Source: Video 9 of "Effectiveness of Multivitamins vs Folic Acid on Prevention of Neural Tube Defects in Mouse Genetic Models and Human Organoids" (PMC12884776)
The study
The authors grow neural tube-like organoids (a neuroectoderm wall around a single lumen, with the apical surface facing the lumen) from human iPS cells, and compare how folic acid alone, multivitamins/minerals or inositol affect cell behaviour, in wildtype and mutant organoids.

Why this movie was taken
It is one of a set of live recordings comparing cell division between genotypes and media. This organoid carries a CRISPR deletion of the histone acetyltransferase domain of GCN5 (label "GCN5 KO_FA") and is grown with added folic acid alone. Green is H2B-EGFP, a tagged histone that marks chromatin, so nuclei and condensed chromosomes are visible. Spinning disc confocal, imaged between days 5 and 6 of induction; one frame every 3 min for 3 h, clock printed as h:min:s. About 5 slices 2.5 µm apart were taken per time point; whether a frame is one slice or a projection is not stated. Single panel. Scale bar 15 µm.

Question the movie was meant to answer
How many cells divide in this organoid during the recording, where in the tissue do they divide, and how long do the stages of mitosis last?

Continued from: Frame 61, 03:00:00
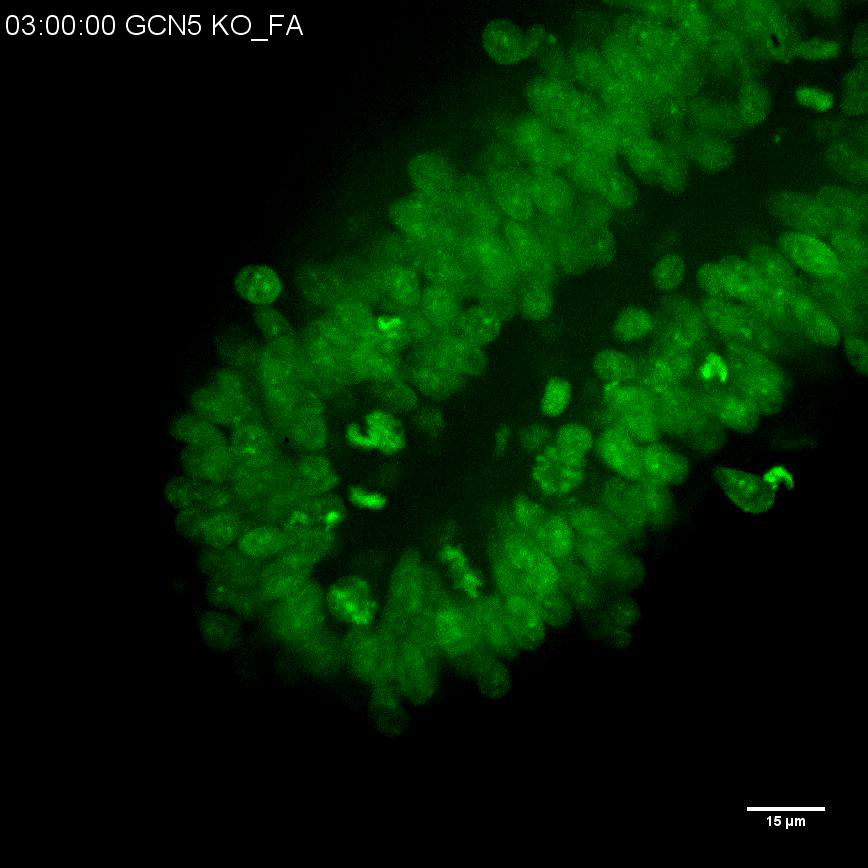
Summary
This GCN5-deleted organoid is a pseudostratified neuroepithelium whose progenitors spread their interphase nuclei through the wall but divide at the lumen. H2B-EGFP shows chromatin compacting, aligning, separating and relaxing, out of step between neighbours.

At 0 min one cell was in anaphase and another near metaphase; the latter split by 12 min. Several more divided at 24-54 min, then daughters decondensed during a lull at about 63-78 min, with few new entries. Entry resumed at 81-87 min, leading to anaphases at 111-123 min. One progenitor held its plate from 93 to 144 min and split by 147, presumably after prolonged checkpoint signalling. Another probably underwent tripolar anaphase at 156 min. Two more divided clearly at 171-177 min, and a dim one probably did. At 180 min a rosette, a ragged plate, a condensing tip nucleus and a cell that had kept one plate from 144 to 177 min were unfinished.

Many divisions were planar, which would keep both daughters in the epithelium. Several very bright chromatin bodies, basal or within the wall, never divided and are probably dying nuclei.

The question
The movie answers this partly. I count about 14 clear divisions, including the one already in anaphase at 0 min and the probable tripolar one, plus about six probable ones. Focus changes make this a minimum for the organoid. Location is clear: every resolved division was apical (12, 45-54, 111-123, 147, 171-177 min).

Stage times are approximate. Congression usually took 6-12 min and metaphase about 9-20 min, with longer holds of at least 24 min (66-90), at least 33 min (144-177) and 51-54 min. Sister sets reached full separation in 3-6 min, and chromatin neared interphase appearance 18-27 min after anaphase onset. This movie alone cannot show effects of GCN5 loss or folic acid. In the paper's wildtype recording (Supplemental Video 7) one progenitor also kept a plate-like array for about 40 min before dividing, and bright fragmented chromatin is present, so neither a long hold nor cell death is peculiar to this mutant.

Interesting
1. One aligned progenitor waited 51-54 min before a normally paced anaphase (93-147 min), while neighbours divided sooner. An unattached or wrongly attached kinetochore could sustain the checkpoint. The delay is fairly certain, its cause unknown. Test: image kinetochores and MAD1 or MAD2 in full volumes, across genotypes, and briefly inhibit MPS1.

2. A rocking plate gave three chromatin sets (153-162 min), suggesting extra centrosomes or split poles, with likely aneuploid daughters. In cultured human cells, impairing the acetyltransferase activity of GCN5 and its relative PCAF gives excess centrosomes, and their acetylation of PLK4 is thought to prevent this (PMC5095585), so a link to the mutation is possible but untested here. Confidence is moderate to low, because an overlapping cell could supply the third set. Test: label centrosomes and tubulin, follow the daughters, and compare with wildtype.

3. A bright, curved chromatin body stayed beside the same elongated basal nucleus for 3 h (0, 33, 87, 129, 180 min). It may be a corpse held or engulfed by a neighbour that clears it slowly. Persistence is clear, engulfment is a guess. Test: image membranes, cleaved caspase-3 and a phagosome acidification marker.

